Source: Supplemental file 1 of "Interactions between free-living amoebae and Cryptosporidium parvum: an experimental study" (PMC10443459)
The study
The authors put oocysts of the parasite Cryptosporidium parvum, purified from the feces of infected calves, together with free-living amoebae (Acanthamoeba castellanii or Vermamoeba vermiformis, grown axenically). They count both organisms, score amoeba encystment, test oocyst infectivity and look for phagocytosis by several kinds of microscopy.

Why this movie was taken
It is the live-imaging part of the phagocytosis work. A. castellanii and C. parvum oocysts were incubated together in a MatTek dish at 10^5 cells/mL, one oocyst per amoeba, and filmed on a Zeiss CellDiscoverer 7 with a 50x water-immersion objective. The picture is one greyscale, relief-like transmitted-light view with black side borders; no fluorescent marker is mentioned for it. The frames shown have no labels, clock or scale bar. The frame interval, total duration, temperature and medium for this video are not stated, nor is whether a bacterial biofilm was present.

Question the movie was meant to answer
How do the amoebae and the oocysts behave with respect to each other when they share a dish, and what happens where they meet?

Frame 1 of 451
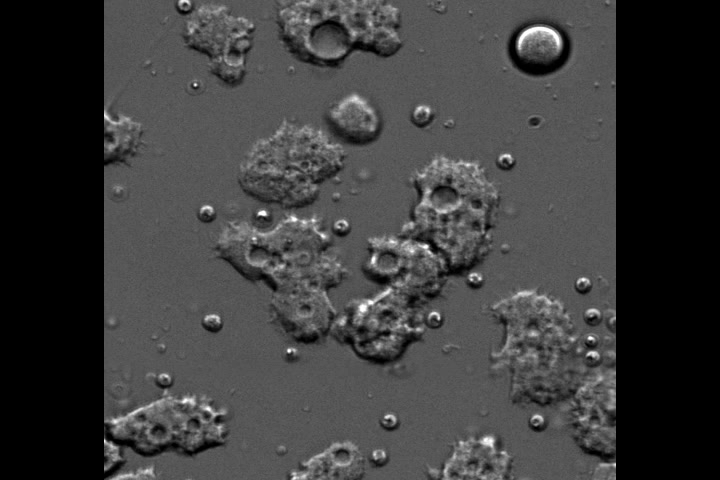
*Acanthamoeba castellanii* trophozoites are sharing the dish with *Cryptosporidium parvum* oocysts, a pairing of mobile phagocytes and passive particles. Most amoebae are spread on the substrate as active feeding-stage cells, their edges bearing the spiky, actin-supported acanthopodia typical of the genus. Their granular cytoplasm holds many vacuoles. The single large clear one in several cells is probably the contractile vacuole, which expels water, though a still frame cannot separate it from a large digestive vacuole.

The small refractile spheres between them fit oocysts: each is a tough-walled transmission stage, about 5 µm wide in other work, that normally encloses four sporozoites and a residual body. It has no locomotion, so encounters should depend on amoeba crawling, and on drift if the oocyst is loose. In other studies *Acanthamoeba* takes in particles through actin-driven phagocytic cups; the test here is whether contact leads to uptake, sticking or indifference.

At the start, most oocysts lie free, but a few sit at or very near amoeba margins, including one beside the central cluster. I cannot identify an oocyst clearly inside a cell. One compact, smooth body among the spread cells may be a rounded amoeba; the larger, highly refractile sphere remains unidentified.

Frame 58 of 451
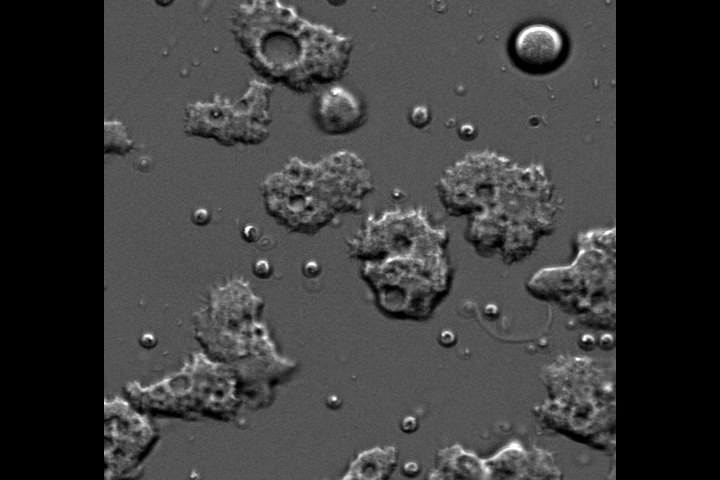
The amoebae are actively crawling and remodelling, and their contacts with oocysts mostly end in displacement or separation. The central cluster loosens, joins neighbours and splits again, as cells extend broad fronts while keeping spiky acanthopodia; actin assembly probably drives the advance and actomyosin the retraction. Touching amoebae separate again, so I see no sign of fusion.

The oocyst beside the central cluster is still outside the cells after that group has shifted. To its left, an amoeba runs onto another oocyst, which stays traceable as a refractile body within the cell's outline and then at its trailing edge. It next stands out of focus just off the margin, probably above the substrate, and settles as a free oocyst more than three oocyst widths from where it began. It was therefore probably carried on the cell surface and shed; brief internalization is less likely, since it stayed refractile and at the edge.

Clear vacuoles shrink and reappear in some cells, supporting contractile vacuole cycling, but the uppermost amoeba keeps its large one. The compact rounded body remains unspread. A thin curved thread near the right-hand cells may be a retraction fibre.

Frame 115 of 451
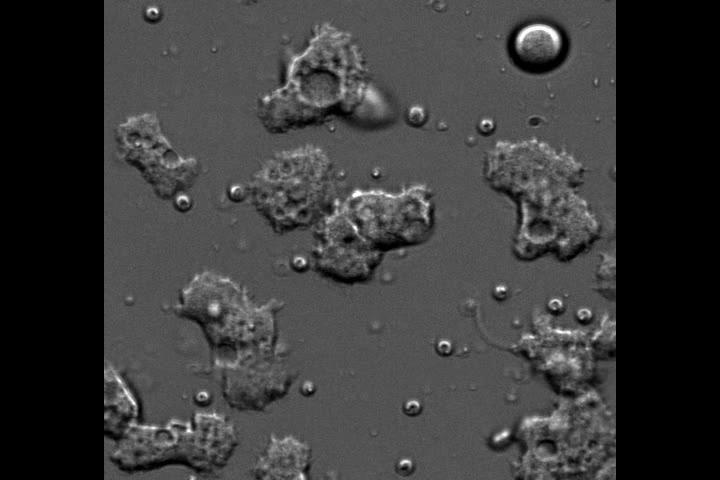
The amoebae keep crawling and handling oocysts mechanically, but no contact yet ends in clear internalization. On the right, an amoeba advances over a pair of oocysts; one disappears from view, then both lie free beyond its ruffled edge. As in the earlier overrun, passage under or over the cell is the simpler reading, though brief uptake and release is possible.

The lower-left amoeba sweeps away through several oocysts and returns. An oocyst touches its margin, and a blurred refractile body now lies within its outline. This is the best uptake candidate so far, but the blur suggests a different focal plane, so it may be riding on the upper surface.

Central cells form a chain with the right-hand amoeba, then detach. The compact body shifts and blurs as the uppermost amoeba presses against it, suggesting weak attachment. The curved thread stays put as cells leave and cover it, so it is not a live tether, but perhaps abandoned membrane or debris.

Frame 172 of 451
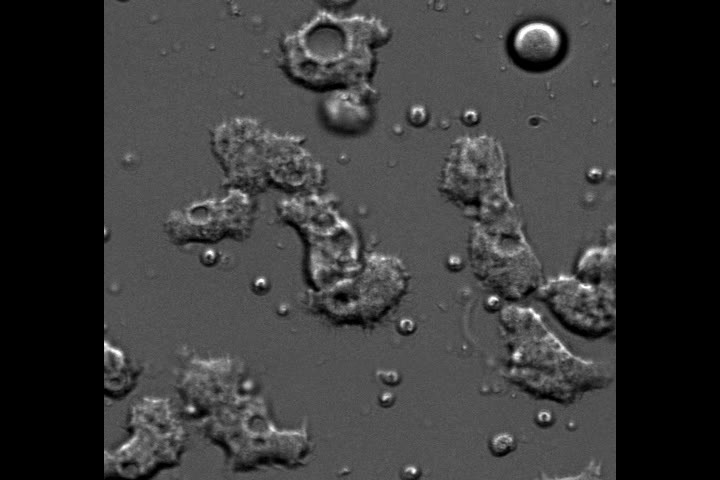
The crawling amoebae keep collecting and shedding oocysts, and the strongest uptake candidate has weakened. As the lower-left amoeba leaves, refractile particles lie free behind it. It then sweeps rightward, leaving two oocysts side by side where one had been; the newcomer was probably pushed or dragged there, perhaps clinging to the cell surface. The cell touches the central cluster, backtracks over the abandoned particles and now has two blurred refractile bodies at its edges, one probably a recently free oocyst. Whether they are above, below or inside remains unresolved.

A new candidate is at the left: one of two neighbouring oocysts is caught where an amoeba meets the central chain. A bright, blurred body stays at the junction of the two cells for much of this contact, probably that oocyst, but it is no longer distinct by the end. Engulfment is possible, but carriage at the cell edge explains it more simply.

The uppermost amoeba parts from the compact body, then reaches it again with a narrow extension. The body shifts but stays unspread, supporting weak attachment. A granular body larger than an oocyst, exposed at lower right, remains unidentified.

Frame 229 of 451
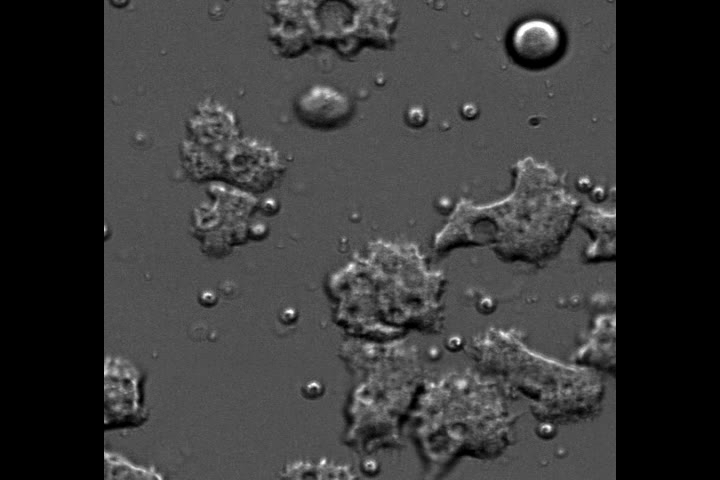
The amoebae keep moving oocysts without clearly keeping any, and two earlier uptake candidates now look like concealment or surface carriage. At the left, an oocyst reappears as soon as the amoebae separate where one had vanished, so my earlier engulfment suggestion loses most of its support. The former lower-left amoeba carries a refractile body at its edge to the central cluster. As it crawls onward, two oocysts are left free along its path, probably the bodies it carried.

On the right, an amoeba's lobe covers an oocyst, which then emerges blurred and displaced as the cell narrows. Two oocysts now hug the small left amoeba's margin, pushed together but still outside.

The unidentified granular body disappears when an amoeba touches it and withdraws beyond the field: uptake or dragging are both possible. The compact body, touched by a second amoeba and then abandoned, changes outline but stays unspread. Clear vacuoles keep cycling.

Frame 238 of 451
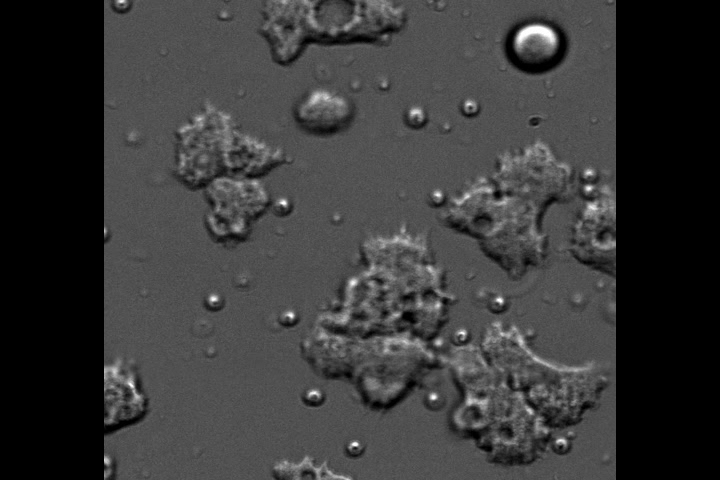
The amoebae remain in a cycle of spreading, retracting and losing oocysts, but the small left amoeba provides a new uptake candidate. One of the two oocysts at its margin is now missing from view as the cell contracts and shifts, while the other stays beside it. Engulfment is possible, but I see no clear vacuole around an oocyst, and earlier disappearances reversed, so concealment is at least as likely.

In the central cluster, the upper amoeba advances a spiky front while a lower neighbour pulls up against it. The lower-right amoeba withdraws its tapered tail and joins the elongated cell, opening a gap that exposes a blurred refractile body, probably an oocyst previously covered. Another oocyst, at the retracting cell's rear, is left free and displaced, which argues against firm adhesion.

The right-hand amoeba's clear vacuole shrinks as its body reshapes, consistent with water expulsion; the uppermost cell keeps its large vacuole. The compact body remains unspread.

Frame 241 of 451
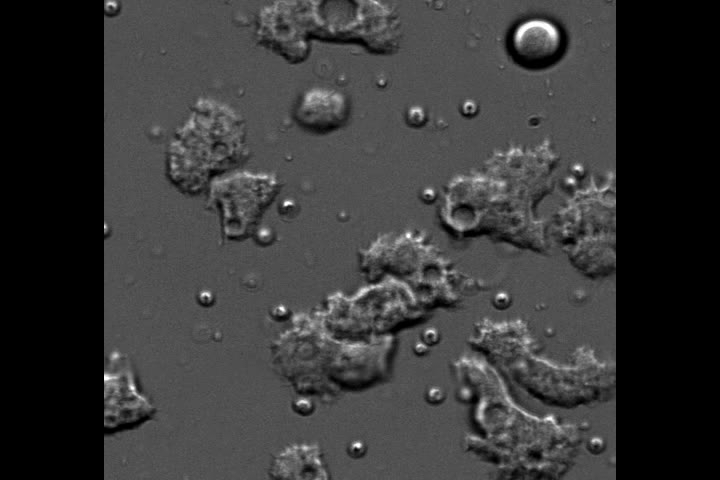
The amoebae keep releasing oocysts, and the latest uptake candidate now favours concealment. A blurred oocyst reappears outside the small left amoeba, against its narrow lower end, while its companion lies free nearby. It was probably carried under or on the cell, though brief uptake and expulsion remains possible.

As the central amoebae pull away from their lower-right neighbours, two oocysts lie side by side in the gap. One is probably the previously covered, blurred body, and neither seems to be retained. The lower-right cells part along a narrow cleft, again without fusing, and another refractile body appears at one flank, apparently outside. The far-right amoeba pushes spiky acanthopodia toward an oocyst pair, which shifts and turns without entering.

The right-hand amoeba's clear vacuole has enlarged again after shrinking, strengthening the case for contractile vacuole refilling. All these changes appear in one jump after two near-identical frames, so their abruptness probably reflects sampling rather than a sudden cell response.

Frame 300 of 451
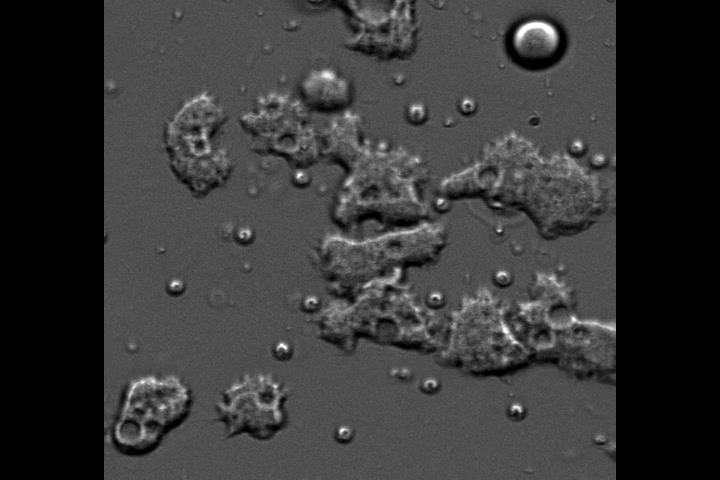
The amoebae are rebuilding their contacts into a new chain, and their crawling pushes oocysts aside without clear uptake. The cell leaving the central cluster moves up toward the two left-hand amoebae, pushing one oocyst ahead of its spiky margin. As it moves on, that oocyst and another it had touched stay roughly where they were left, so any adhesion was brief.

Another oocyst is caught between central cells, then emerges free beside them. One near the right-hand amoeba is covered as that cell joins the chain and is visible again as they part. Of the pair tracked beside the small left amoeba, only one clearly reappears after the advancing cell covers both. The other may be the refractile spot on a central cell's upper edge, so engulfment remains open but unproven.

The right-hand amoeba later withdraws into a tapered tail, again without fusion. Its clear vacuole disappears and returns, further supporting contractile cycling. The compact body remains unspread after renewed contact.

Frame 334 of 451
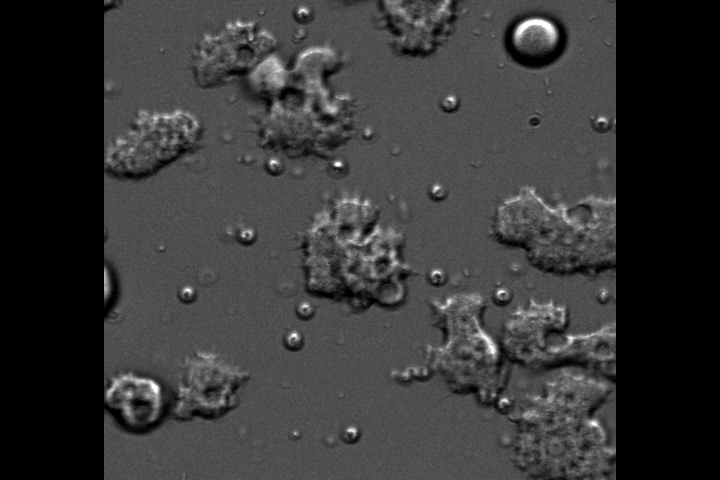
The amoebae keep crawling over and shedding oocysts, but two cells change state. The upper central amoeba advances over a free oocyst, which blurs against its surface. It then swings left over the compact body, and blurred refractile bodies emerge at its lower edge. One is left just outside, either the overrun oocyst or one it already carried, again favouring carriage over retention.

The same amoeba partly covers the compact body and drags or pushes it well to the left, the strongest evidence yet of weak attachment. A smooth arched lobe now rises beside it; a phagocytic cup is possible, but simple wrapping or deformation explains it equally well.

A lower-left amoeba retracts into a sphere, then becomes irregular again, while its smaller neighbour stays spread. That fits temporary loss of adhesion; division or early encystment is possible, but no cyst wall or cleavage is visible.

Beside the lower-right cells, an oocyst is shifted against a doublet of smaller particles. Together they form a beaded chain that touches the amoeba, with the oocyst probably as the bead nearest the cell, so contact here moves the oocyst without taking it in. The two remaining central cells press into a compact cluster, without demonstrable fusion.

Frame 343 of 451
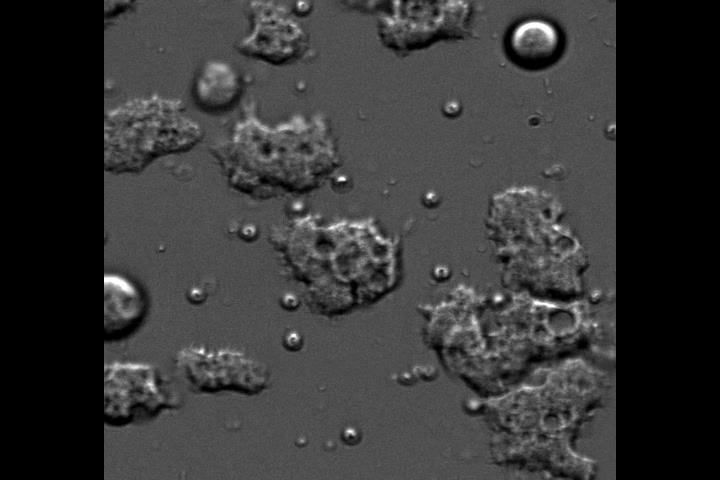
The upper central amoeba lets go of the compact body, so the possible phagocytic cup I noted does not end in uptake. This cell and its upper-left neighbour first press around the body with a thin curved lobe between them, then separate and leave it free. It is now round and blurred, probably lifted off the substrate, and could be a rounded amoeba or a cyst.

As the upper central amoeba moves down, one oocyst is shifted to the central cluster's upper edge and another touches its own margin, both apparently outside.

The lower-left amoeba flattens and regains its spiky edge, so its rounding was temporary loss of adhesion; encystment is now unlikely, and no division followed.

The lower-right cells press together and leave the beaded chain behind, so it was not a stable attachment. A blurred oocyst lies at their upper edge and another beside their cleft, with no clear internalization. A cleft persists in the central cluster, which argues against fusion.

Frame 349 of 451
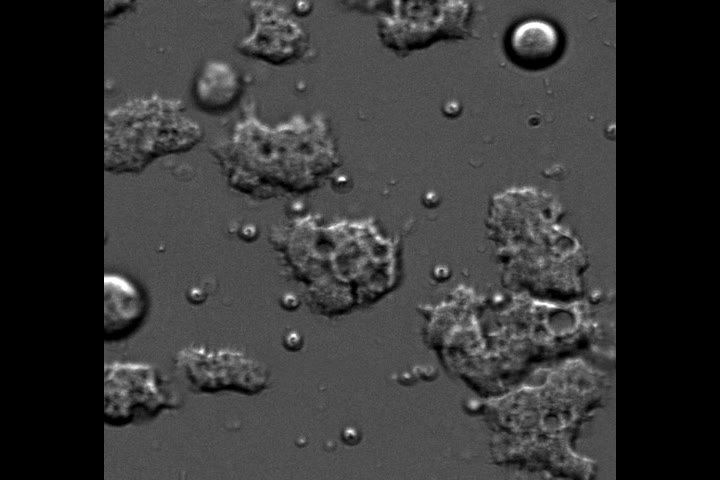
The amoebae and oocysts show no visible change over this interval. Even the fine acanthopodia and the clear vacuoles keep the same outlines, though both have changed repeatedly between earlier time points. Crawling, membrane ruffling and vacuole filling are unlikely to halt together in every cell, so this is probably one recorded moment held over several video frames, not a pause in motility.

The stillness therefore says nothing about how long contacts last. The blurred oocyst at the upper edge of the lower-right cells and the one beside their cleft cannot be counted as stably attached, and neither shows a cup closing around it. The compact body likewise remains free, round and blurred, with its identity unresolved.

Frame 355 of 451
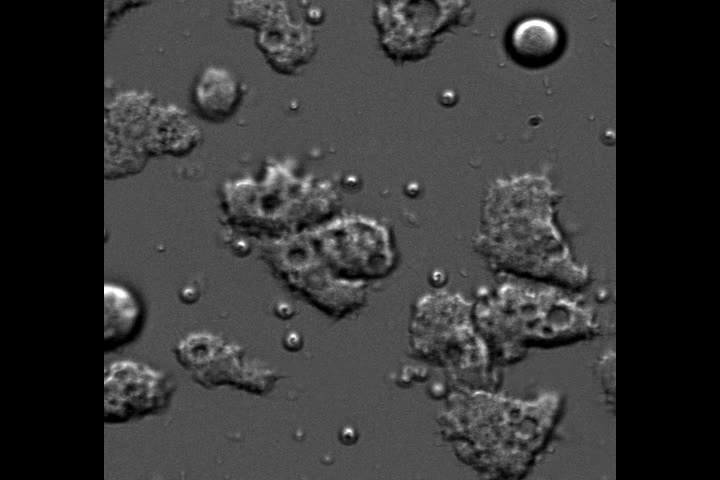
The amoebae are regrouping: the upper central cell presses onto the central cluster while the lower-right group pulls apart. A blurred oocyst that lay in the gap between the upper central cell and the cluster is no longer visible now that they touch. This is a new uptake candidate, but no cup or enclosing vacuole is seen, and most earlier disappearances at cell contacts reversed, so concealment is more likely. An oocyst formerly at the upper central cell's right margin now lies free, and another is brought against its lower left edge, still outside.

In the cluster, a compact, oval cell now stands out against a flatter one along a curved boundary, so these remain two amoebae in contact or overlapping. The lower-right cells separate, leaving a thin lobe between them, and an oocyst shifts with the lowest cell, probably pushed.

The lower-left amoeba that had rounded up stays flattened with a spiky edge, so it is holding its renewed adhesion. Its smaller neighbour, which never rounded, stretches into a tapered tail and shows a clear vacuole. The compact body remains unspread. The shift again arrives in one sampled step.

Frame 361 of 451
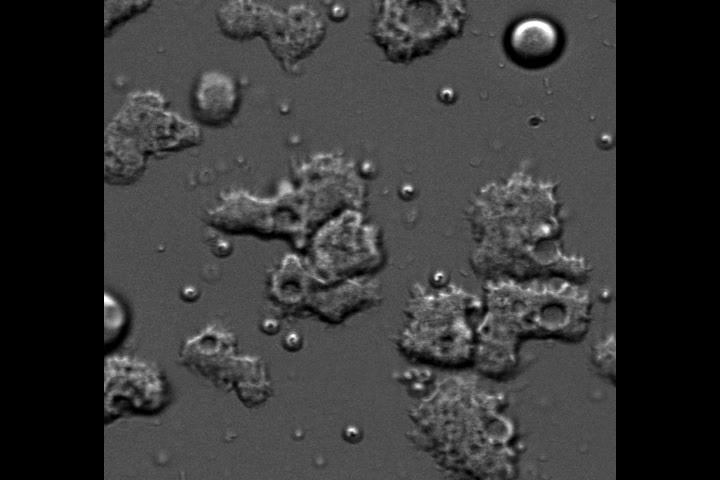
The amoebae are reorganizing their adhesions and fronts, again freeing some oocysts while raising new uptake candidates. The upper central amoeba draws out a tapered lobe and broadens at its other end, where acanthopodia now touch an oocyst. The one it had pressed at its lower edge lies free. A bright blurred body sits in a notch on its upper margin. This could be the oocyst concealed earlier, carried on the surface, or a raised ruffle.

The compact oval cell in the cluster becomes angular and ridged, as if respreading, while its neighbour narrows around a clear vacuole.

The right-hand amoeba now holds a small refractile body within its outline, beside an enlarged clear vacuole. The blurred oocyst from the edge below has gone from there and may be this body, or may lie in the nearby cleft. No cup or enclosing vacuole is visible.

The lowest amoeba shifts toward the beaded chain, probably pushing an oocyst against it, and its clear vacuole enlarges. The smaller lower-left amoeba begins to pull in its tail.

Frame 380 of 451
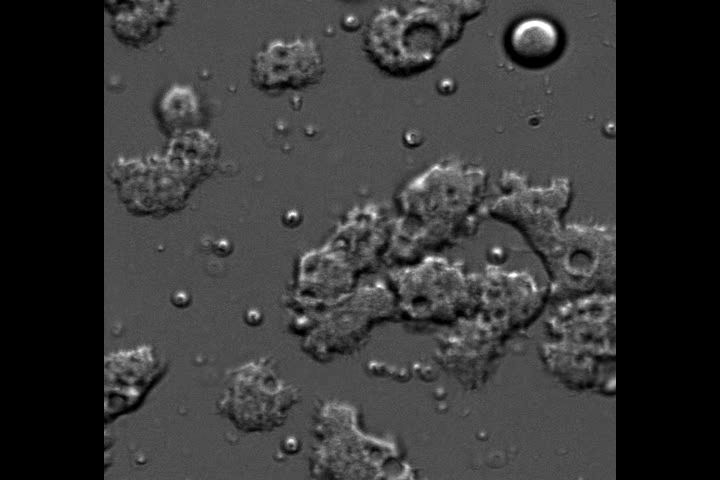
The amoebae are linking into a temporary ring by extending and turning toward one another. The upper central cell swings right to the right-hand amoeba, which has narrowed into a dumbbell and drawn out a lobe, probably through contractile tension between separate adhesions. Cell boundaries remain visible, so this still looks like contact, not fusion.

As the upper central cell leaves, an oocyst lies free near its former lower edge, probably the one concealed there earlier; that weakens the uptake suggestion. The same cell then covers another oocyst that had lain free above the lower-right cells. The refractile body within the right-hand amoeba is no longer distinct. A blurred one appears at the top of the lower-right cells' cleft, and as they close up an oocyst lies free inside the ring, perhaps the same particle.

The lower central amoeba now overlaps a bright oocyst at its left margin. This is a new candidate, but no cup or vacuole shows. The lowest amoeba withdraws, leaving the beaded chain strung out. Pressed by the left amoeba, the compact body shifts but stays unspread.

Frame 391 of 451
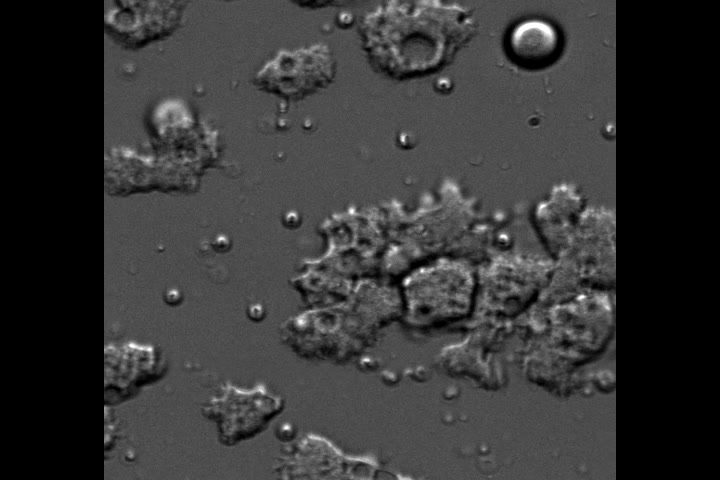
The amoebae close their ring into a crowded sheet, except where the right-hand cell retracts its lobe from the upper central amoeba. That cell flattens toward the others and raises blurred projections along its free edge, probably lifted off the substrate. The central amoeba becomes compact and polygonal, with sharp borders, as neighbours press around it, so individual cells persist without evident fusion.

The oocyst inside the ring, probably the same one, stays free in the narrowed gap, so even near-encirclement by several phagocytes does not force uptake. The lower central amoeba strengthens its uptake candidacy: its margin now extends beyond the bright oocyst, which has barely moved and lies within its outline. Overlap remains possible, since no enclosing vacuole is distinct.

The right-hand amoeba's clear vacuole disappears again, consistent with expulsion, while the uppermost cell keeps its own. The smaller lower-left amoeba contracts into a spiky form. The compact body blurs further beside its neighbour but remains unspread.

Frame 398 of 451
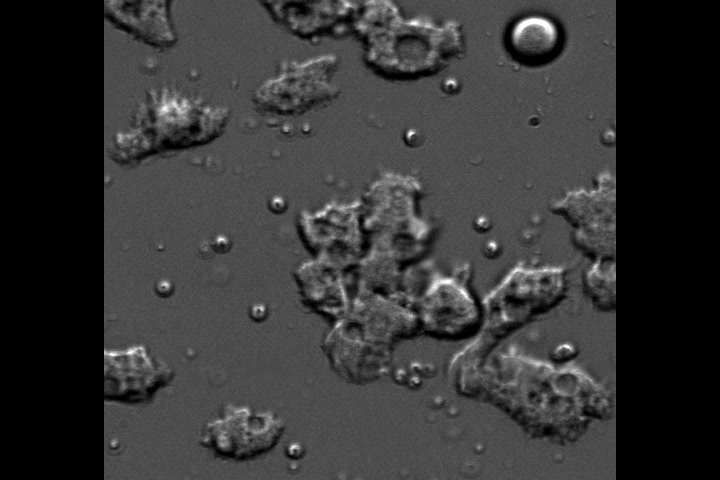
The crowded sheet breaks up as its amoebae pull away from one another, freeing oocysts without forcing uptake. The upper central cell withdraws its rightward lobe and gathers into a column, leaving the gap's oocyst free with a second, previously blurred one. On the right, an amoeba is stretched into a long neck toward the lowest cell, probably by actomyosin pulling between separate adhesions. Their boundary is not resolved at the neck's base, but this alone does not show fusion.

As the lower central amoeba retreats from the bright oocyst, a bright, blurred body first stands in the notch between it and the neighbour above. That neighbour then covers the spot and shows a paler refractile patch within its own outline. The lower central amoeba therefore probably did not keep the oocyst, which may have passed to the neighbour's surface; uptake by the neighbour is also possible, but no enclosing vacuole is seen.

The compact body can no longer be separated from the spiky left amoeba, whose raised, blurred centre occupies roughly its place. It may be covered, engulfed or respreading.

The beaded chain is now bunched up, and clear vacuoles reappear in the lowest and smaller lower-left cells.

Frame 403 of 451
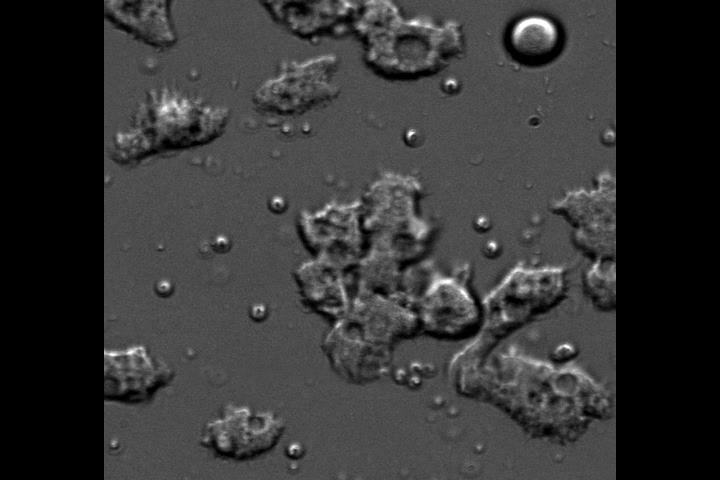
The amoebae and oocysts show no visible change over this interval. Motile features that should differ between real time points, such as the left amoeba's spikes, the right-hand cell's stretched neck and the clear vacuoles of the lowest and smaller lower-left cells, all keep the same outlines. As in the earlier still stretch, this is probably one recorded moment held over several video frames, not a simultaneous arrest of crawling and water expulsion.

The neck therefore cannot be read as a stable bridge, and its persistence here adds nothing for or against fusion. The oocysts lying free beside the cluster give no new information about adhesion. The two open cases also stand where they were: the refractile patch in the lower central amoeba's neighbour may be the bright oocyst, either on its surface or engulfed, and the compact body may still be covered by, inside or part of the spiky left amoeba.

